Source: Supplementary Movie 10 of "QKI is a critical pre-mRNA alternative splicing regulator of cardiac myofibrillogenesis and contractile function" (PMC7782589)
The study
The authors use CRISPR/Cas9 to remove QKI from human embryonic stem cells, differentiate the cells into monolayer cardiomyocyte sheets, and compare them with control sheets. They also put back single QKI isoforms (QKI-5, QKI-6 or QKI-7) with a doxycycline-inducible PiggyBac system.

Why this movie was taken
It belongs to the set of movies on the isoform add-back lines. It shows a sheet at Day-15 of differentiation made from QKI-deleted cells carrying inducible QKI-7 (hESCs-QKIdel:QKI7ind), with doxycycline, so QKI-7 is switched on. The text describes QKI-7 as an isoform without a nuclear localization signal. The day doxycycline was started is not given for this movie. It is a single greyscale view that looks like transmitted light, with no fluorescent marker visible; black bands at top and bottom are only borders. No clock or scale bar is visible in the frames supplied, and frame interval and magnification are not given.

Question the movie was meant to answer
Does this sheet move by itself, and if so, how strongly, where, and how well coordinated is the movement across the field?

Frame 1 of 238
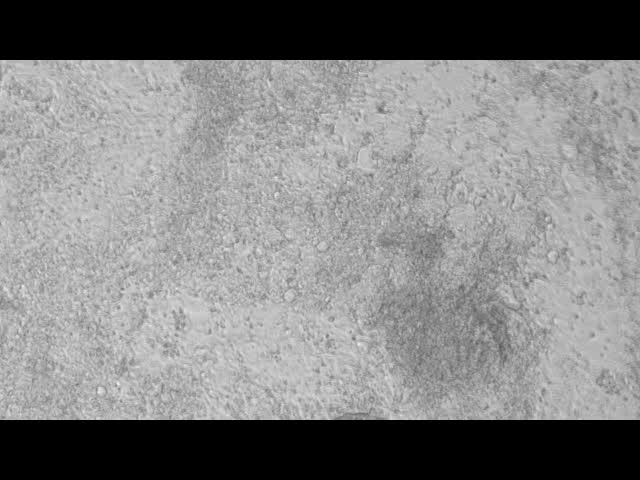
These are human stem-cell-derived cardiomyocytes growing as a sheet at day 15, an age at which normal cultures usually beat on their own. In such sheets, pacemaker-like cells depolarise spontaneously, gap junctions pass the impulse to their neighbours, and calcium entry triggers further release from internal stores. Myosin then pulls on actin within sarcomeres, and adherens junctions carry that force from cell to cell.

QKI binds RNA and, in other work, directs alternative splicing in muscle, including transcripts for contractile and cytoskeletal proteins. These cells lack their own QKI and have only induced QKI-7, which has no nuclear localization signal. Because splicing happens in the nucleus, the movie asks whether this isoform can still support a working contractile sheet. It may act mainly on mRNA stability or translation in the cytoplasm, or some may reach the nucleus.

The culture is nearly continuous but uneven: dense, probably multilayered patches, which darken transmitted light, are joined by granular cell layers and separated by thinner, flatter areas with scattered rounded cells or debris. The dense ridges are where I would look first for pulling. Sarcomeres cannot be resolved, cell identity is unmarked, and a single frame cannot show whether the sheet is beating or at rest.

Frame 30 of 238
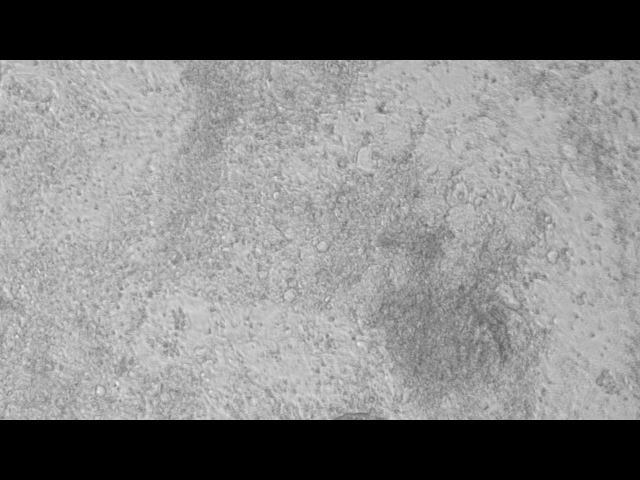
The sheet rests for most of this stretch and then begins a contraction in its last two frames. Until about frame 28 the dense ridges, granular layers and thin areas hold their places. By frame 30 the long dense ridge, the granular layer on its inner flank and the layer on its outer side have all shifted together toward the outer edge of the field, by less than a tenth of a rounded cell's width. The large patch has barely moved.

A shift this sudden and shared points to myocytes shortening after a rest and not to slow cell migration. The cells nearest the field's outer edge have moved most, so the first pull probably comes from coupled tissue just outside the view, with the layers seen here partly dragged along. That some cells shorten means they have working sarcomeres and a rise in calcium, which QKI-7 either supports or at least does not prevent. Transmitted light reports movement and not voltage, so it does not show where the impulse began.

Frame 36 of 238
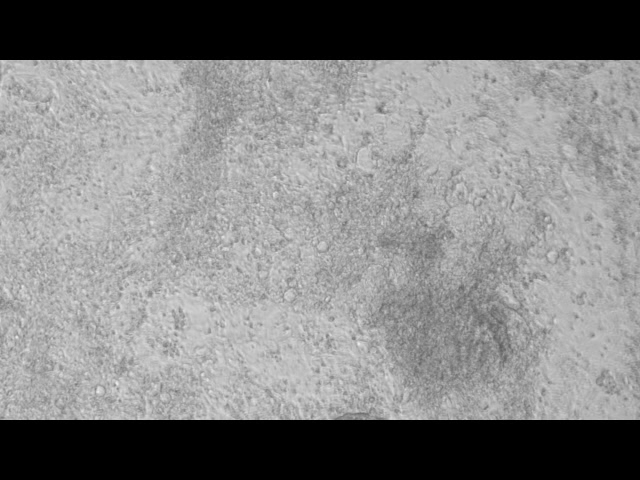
The contraction now builds and spreads across the sheet to the large dense patch. The granular layer between the two dense regions is drawn toward the long ridge, and the pale cell at its edge, still in place at frame 30, has begun to follow. Near the patch, cells converge within the tissue and its centre shifts toward the folded edge, so the patch is shortening by itself and not only being dragged.

The patch follows the cells beyond the ridge by roughly four to six frames. A delay like this could be the time the impulse takes to cross the sheet, or slack being taken up between stiff and soft regions; movement alone cannot separate the two. In other stem-cell-derived sheets, contraction can begin at several sites even when the electrical wave travels one way (PMC7511828). The displacement stays near a tenth of a rounded cell's width, so this is a weak beat.

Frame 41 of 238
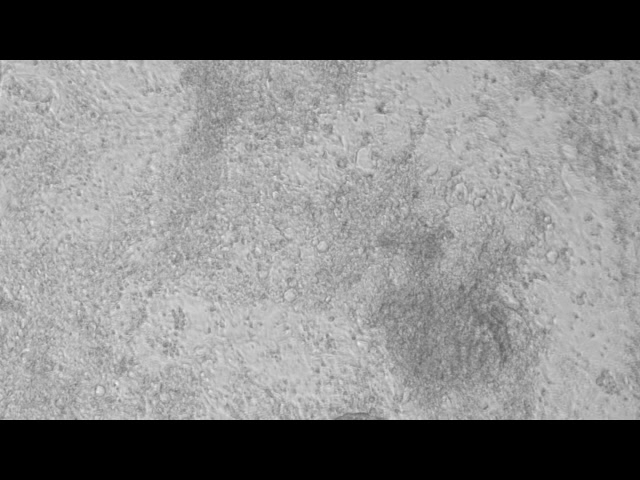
The myocytes hold their contraction, and the tissue's pulls are rearranging. Cells converge most strongly on the upper part of the long dense ridge, with smaller foci at its lower end and in the granular layer beyond the flat clearing. The granular layer on the ridge's inner flank keeps moving toward it, while the layer on the outer side, first carried away from the ridge, turns back toward it. The large patch and the smaller cluster above it are shortened too.

The clearing is stretched at the same time, as a thin layer with little muscle should be when its neighbours shorten. So force does pass between regions, probably through cell junctions and shared matrix. The reversal in the outer layer suggests that pulls on its two sides do not peak together. Fine texture also flickers with compression, but the cells themselves have moved.

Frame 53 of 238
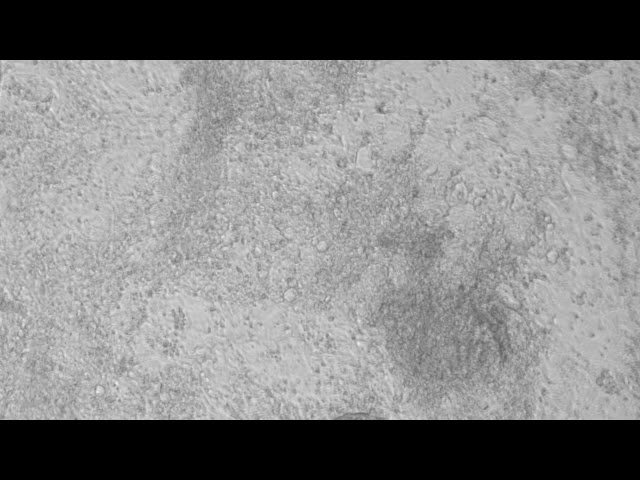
The large dense patch lets go while the long ridge is still contracting. The patch loses half its shortening by about frame 46 and is back to its resting area by frame 49, and the smaller cluster above it follows by about frame 53. The ridge reaches its strongest convergence in those same frames, about 3 to 4 per cent in area over its upper part, and the granular layer is drawn furthest toward it. The thin layer on the ridge's outer side is stretched.

Regions of this sheet therefore share one contraction but do not end it together. Shorter calcium transients or action potentials in the patch could release it early, or the longer pull of the ridge could stretch it back out. Its coarse parallel bands persist as it relaxes. They span many cells, too large to be sarcomeres, and are probably pleats in a thick layer.

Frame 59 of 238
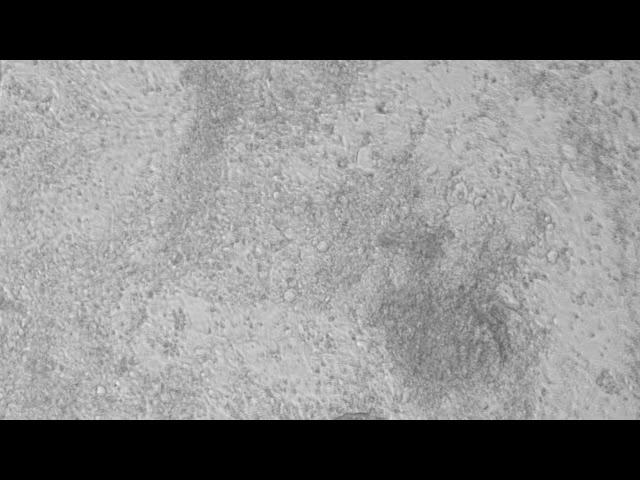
The sheet relaxes. The ridge and the focus beyond the clearing lose most of their shortening at about frames 55 to 57, and the granular layer springs back from the ridge, so that by frame 59 most of its displacement has gone. The stretched clearing and outer layer shorten back at the same time. The large patch, already slack, contributes little.

The return to the starting positions shows elastic recoil, as expected when calcium is cleared, myosin lets go of actin, and stretched cells and matrix restore the resting shape. Tissue that had migrated or torn would not return like this. The whole contraction has lasted about 25 to 30 frames at the ridge and nearer 15 in the patch. At ordinary video rate, which is a guess, the ridge would stay contracted for nearly a second.

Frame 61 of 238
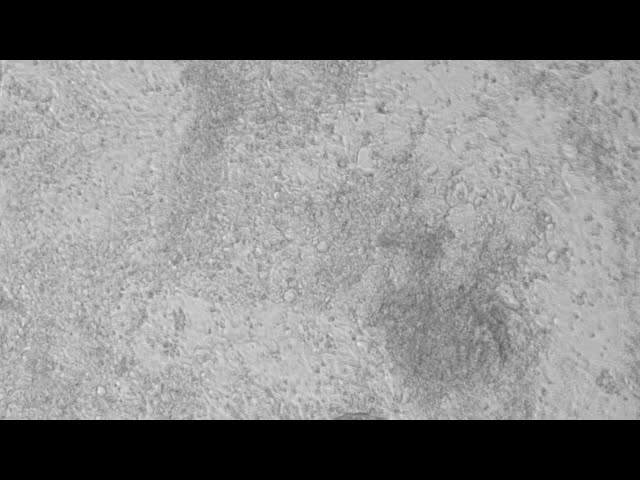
The last of the contraction leaves the sheet. Between these two frames the granular layer and the layer on the ridge's outer side settle most of the way back to rest, with only the cells nearest the outer edge still slightly displaced. Part of this small step is a compression refresh redrawing positions that had lagged, so its exact timing is uncertain.

The ridge's edge, the dark cell at its lower end and the small bright cell on its flank are again where they were before the beat. The myocytes have therefore finished one full cycle of shortening and recoil without leaving a lasting change in the sheet.

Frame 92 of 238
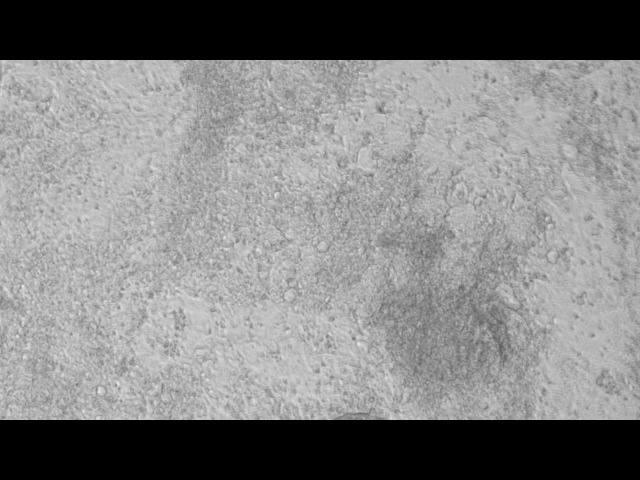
The sheet rests after its first beat. The ridge, the granular layer, the large patch and the thin outer layer keep their positions through about 30 frames, apart from a small final settling of the outer layer, and no region twitches alone.

This is the relaxed pause between beats: calcium has been cleared and the myocytes wait for the next impulse. The pause says as much about the rhythm as the beat does. No island contracts by itself during it, so any separate pacemaking regions are either absent from the field, silent, or too weak to move their neighbours. If the movie runs at video rate, a guess, the pause already lasts about a second.

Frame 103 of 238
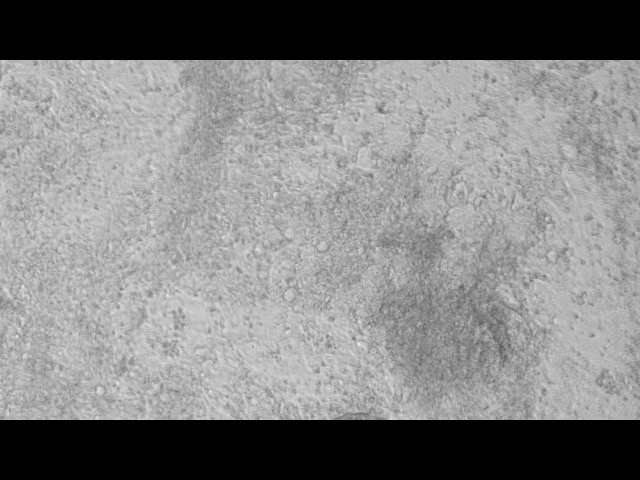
A second contraction begins near the end of this stretch. The sheet stays at rest until about frame 98. The granular layer beyond the flat clearing then moves first, again toward the outer edge of the field, and by frame 103 the clusters in the clearing, the long ridge and the granular layer on its inner flank have shifted. The large patch has just started to move toward its folded edge.

The start comes about 70 frames after the first and begins on the same side, so the same source probably drives both beats, perhaps pacing cells outside the view on that side. The clearing is again stretched, because its thin cells yield as the denser layers around them pull. At video rate, a guess, the interval would be a little over two seconds, a slow rhythm for a sheet of this kind.

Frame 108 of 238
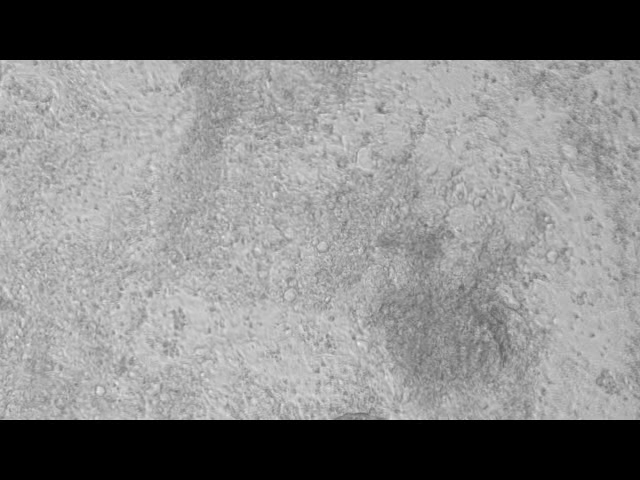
The second contraction spreads through the rest of the sheet. The granular bridge between the long ridge and the large patch moves toward the ridge; the pale cell and its dark neighbour are carried along, and cells converge on the ridge, the smaller cluster and the patch. The patch again shifts toward its folded edge a few frames after the cells beyond the ridge.

The pattern closely repeats the first beat, both in which places shorten and in which direction the layers between them are drawn. Such repetition argues for a fixed arrangement of myocytes and coupling and against random twitching. Cells between the ridge and patch move toward the ridge, so in that layer the ridge and its surroundings pull harder than the patch does.

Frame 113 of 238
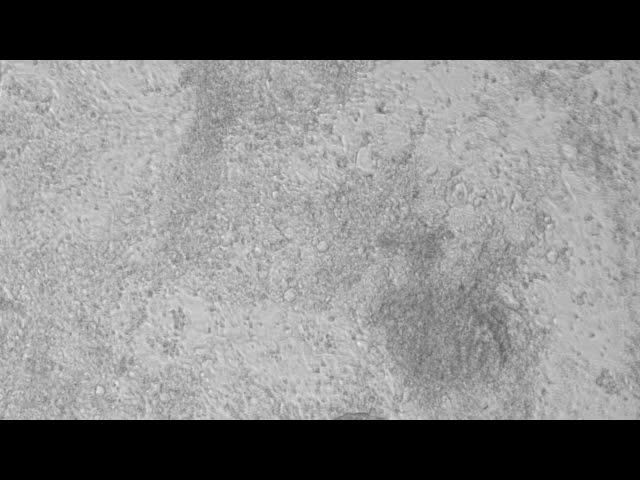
The sheet holds its second contraction. The ridge stays shortened and the granular cells on its inner flank remain drawn toward it. On the ridge's outer side the thin layer swings slowly back toward the ridge, as it did in the first beat. The large patch and the small cluster are also still contracted.

The plateau is long for a simple twitch. Slow calcium removal, long action potentials or cells that reach peak force at different times could each prolong it. Image grain is refreshed during this interval, but the raised displacement is present before and after the refresh, so the held contraction is real.

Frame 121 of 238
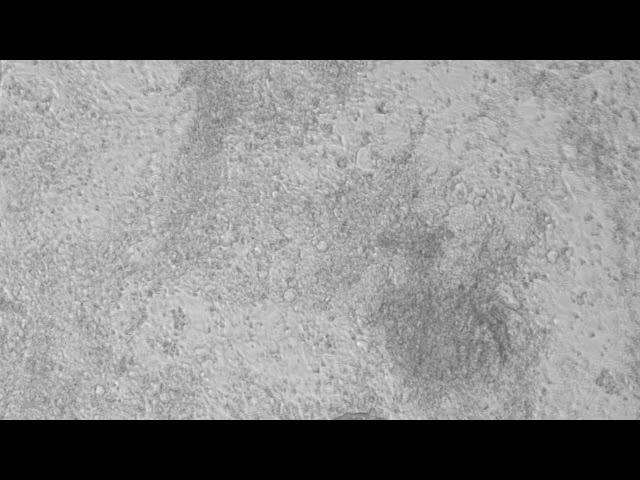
The large dense patch relaxes before the ridge for the second time. Its convergence falls to half by about frame 117 and has gone by frame 121, and its centre drifts back toward the smaller cluster. The ridge and the focus beyond the clearing are meanwhile at their strongest, and the granular layer lies furthest toward the ridge. The smaller cluster starts to release later than the patch.

The fold on the patch's margin barely moves even though the patch around it shortens, so it behaves as a stiff or firmly attached pleat and is a poor gauge of force. The repeated early release means the mismatch between patch and ridge is a stable property of this sheet. It could reflect shorter contractions in the patch's myocytes, or stretching of a weaker region by a stronger one.

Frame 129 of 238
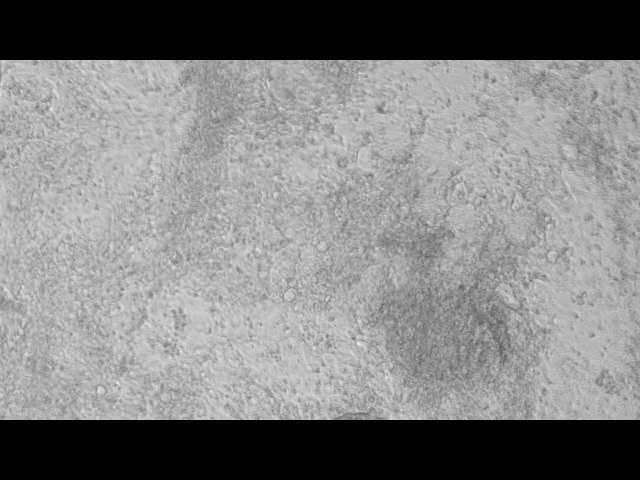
The rest of the sheet relaxes over these eight frames. The ridge and the outer foci lose half their shortening at about frames 126 to 128, and the granular layer, with its round cells, springs back from the ridge. The pale cell and its dark neighbour return as well, and the clearing is no longer stretched.

The second beat has followed the same course as the first: the cells beyond the ridge move first, the patch releases early, then the ridge and the focus beyond the clearing let go nearly together. A shared start and one contraction per region in each beat mean the regions are driven together, electrically or by mechanical coupling. The staggered release shows that their mechanical timing is not uniform.

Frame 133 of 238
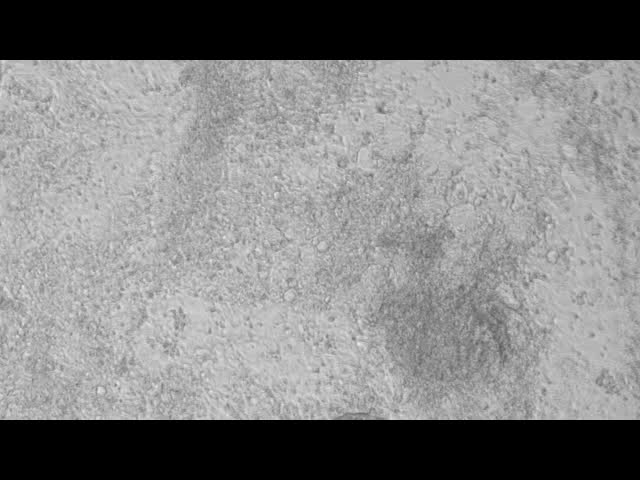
The sheet completes its second relaxation. The small bright cell and round cells of the granular layer, the pale cell and its dark neighbour settle close to their resting places, and only a small residual displacement remains, mainly on the outer side of the ridge. The clearer cell borders in the last frame come from a compression refresh, but they confirm that the cells have returned.

The slow final settling probably reflects passive recoil of stretched cells and matrix, or a tail of calcium still being removed. The sheet again keeps no lasting deformation from the beat.

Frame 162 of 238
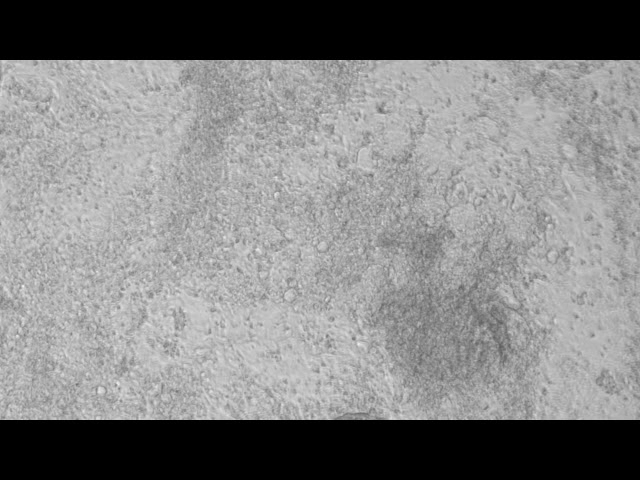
The sheet rests again, in its second pause between beats. The last slight displacement on the outer side of the long ridge fades early in this stretch. After that the ridge, the fold in the large patch, the clearing and the round cells of the granular layer hold still, and no region contracts alone.

The pause matters for coordination. If the patch and the ridge had separate rhythms, at least one should sooner or later twitch while the other was at rest. So far each has contracted only when the other did. Their differences are therefore in the timing within a beat and not in how often they beat, at least over the two beats seen.

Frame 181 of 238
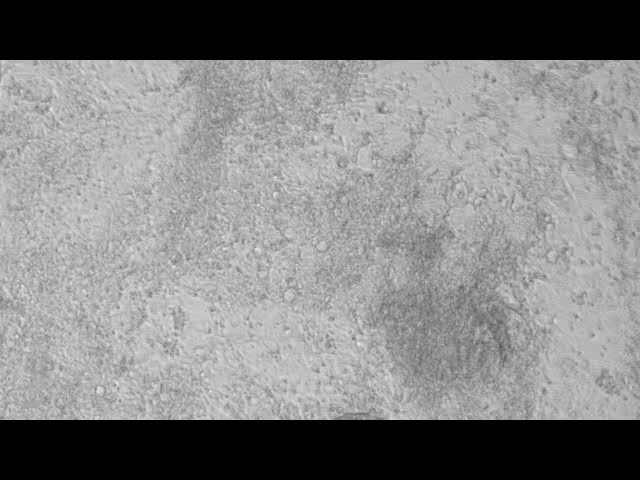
A third contraction begins in the last few frames. The sheet is at rest until about frame 178. By frame 181 the granular layer beyond the clearing has shifted outward almost as far as in earlier beats, the dark clusters in the clearing and the ridge have moved with it, and cells in the large patch are starting to converge.

This start comes about 78 frames after the second, against about 70 between the first and second, so the rhythm is slow and perhaps slightly irregular; two intervals are too few to say more. The origin on the same side supports a single repeating source outside or at the edge of the view. A late frame refresh sharpens the image but does not create the motion, which several neighbouring regions share in direction.

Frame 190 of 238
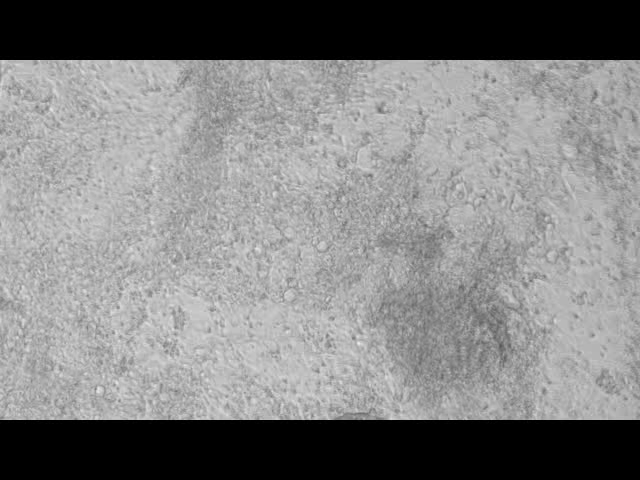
The third contraction builds to its plateau. The granular layer beside the long dense ridge is drawn toward it, with the pale cell and the round cells deeper in following, and cells converge on the ridge, the focus beyond the clearing, the small cluster and the large patch. The patch is fully shortened by the end, a few frames after the cells beyond the ridge moved.

The same places shorten by nearly the same amount as in the first two beats. Myocytes are therefore distributed unevenly but stably, or some regions are stiffer than others. Coupling is good enough for every active region to join each beat. Neither failed pacing nor a complete loss of coupling describes this sheet; weak and unevenly timed force describes it better.

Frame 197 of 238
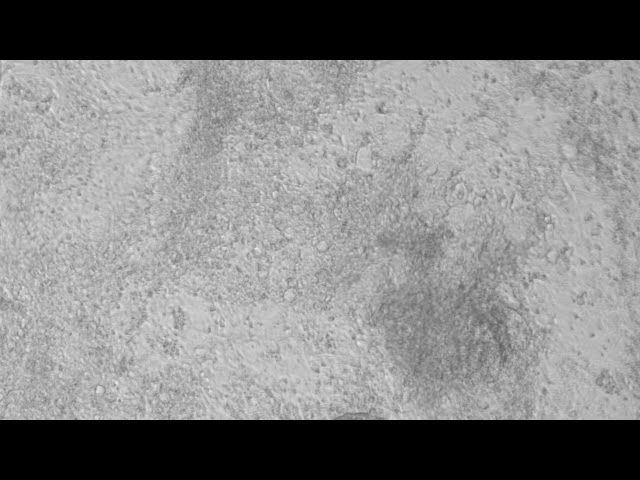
The large dense patch again relaxes ahead of the ridge. It loses most of its shortening around frames 195 to 196, its centre moving back from the fold and toward the smaller cluster, while the long ridge and the focus beyond the clearing stay contracted. The smaller cluster peaks and then starts to release.

This is the third repeat of the same order, so the patch's shorter contraction is unlikely to be chance. Its coarse pleats and fold keep their shape while the tissue around them shortens and lengthens by about one per cent. The pleats are thus probably a fixed form of the thick layer and not the product of each beat. Whether the patch is early because of its own myocytes or because the ridge pulls it back out cannot be told from movement.

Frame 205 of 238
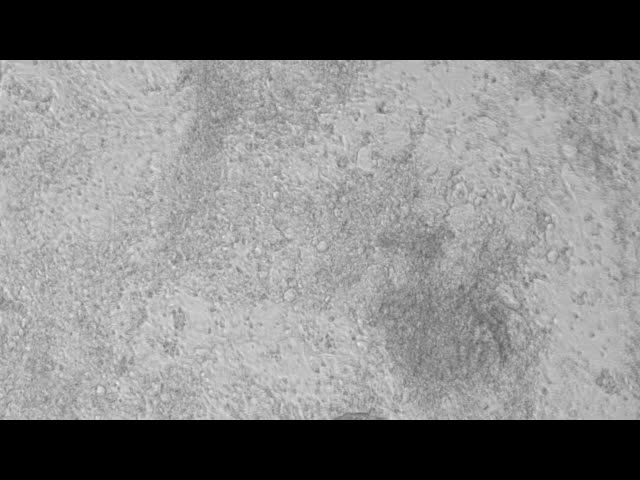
The ridge and the outer foci relax, following the patch. The ridge gives up half its shortening at about frame 204 and the focus beyond the clearing at about frame 206, and the granular layer recoils from the ridge. By the end the field's median displacement is less than half of its plateau value, and the large patch and its surroundings are nearly at rest.

The interval shows the sheet's coordination most clearly: the patch is slack while the ridge and the layers beyond it still hold some tension, about nine frames behind. All regions have nevertheless completed the same beat. Induced QKI-7 is therefore compatible with spontaneous beating in these cells. A sheet without QKI-7 would be needed to tell whether it contributes.

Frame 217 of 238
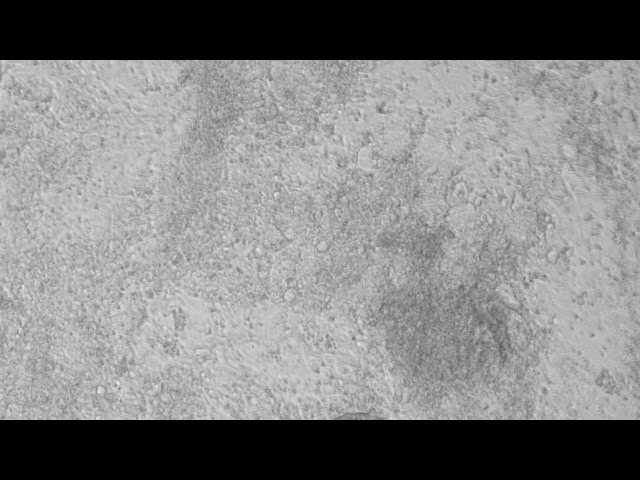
The third beat finishes, and the sheet returns to rest. The remaining displacement on the outer side of the ridge and around the flat clearing fades over these twelve frames; the dark clusters and the bright round cell nearby settle back, with at most a slight offset left near the field's edge. The fold and the patch are already still.

Relaxation again ends on the side where movement began, so cells there move for the longest part of each beat. Long action potentials or slow calcium removal in those myocytes could explain this, as could slow recoil of soft tissue. Calcium imaging would separate these.

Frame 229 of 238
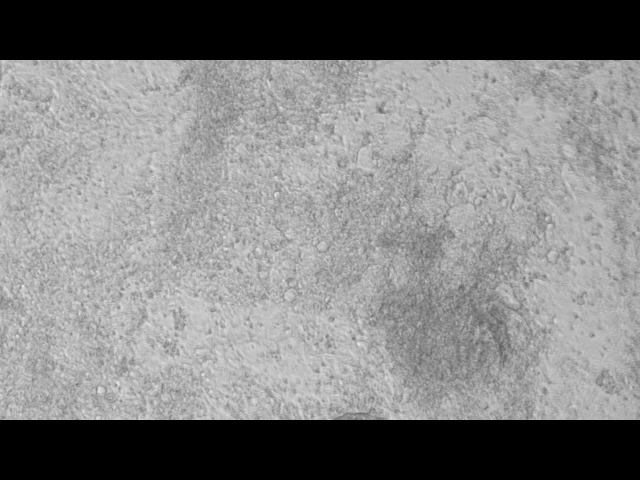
The sheet rests in the pause after its third beat. The ring-shaped cell beyond the small cluster, the dark cells of the thin outer layer, the fold in the large patch and the round cells of the granular layer all hold their places, and the change in grain is compression.

With the movie nearly over, three beats have been seen, separated by true pauses, and no region has contracted outside them. Too few frames have passed since the last beat to expect another at the rhythm seen so far. The stillness here is therefore diastole and does not mean the sheet has stopped beating.

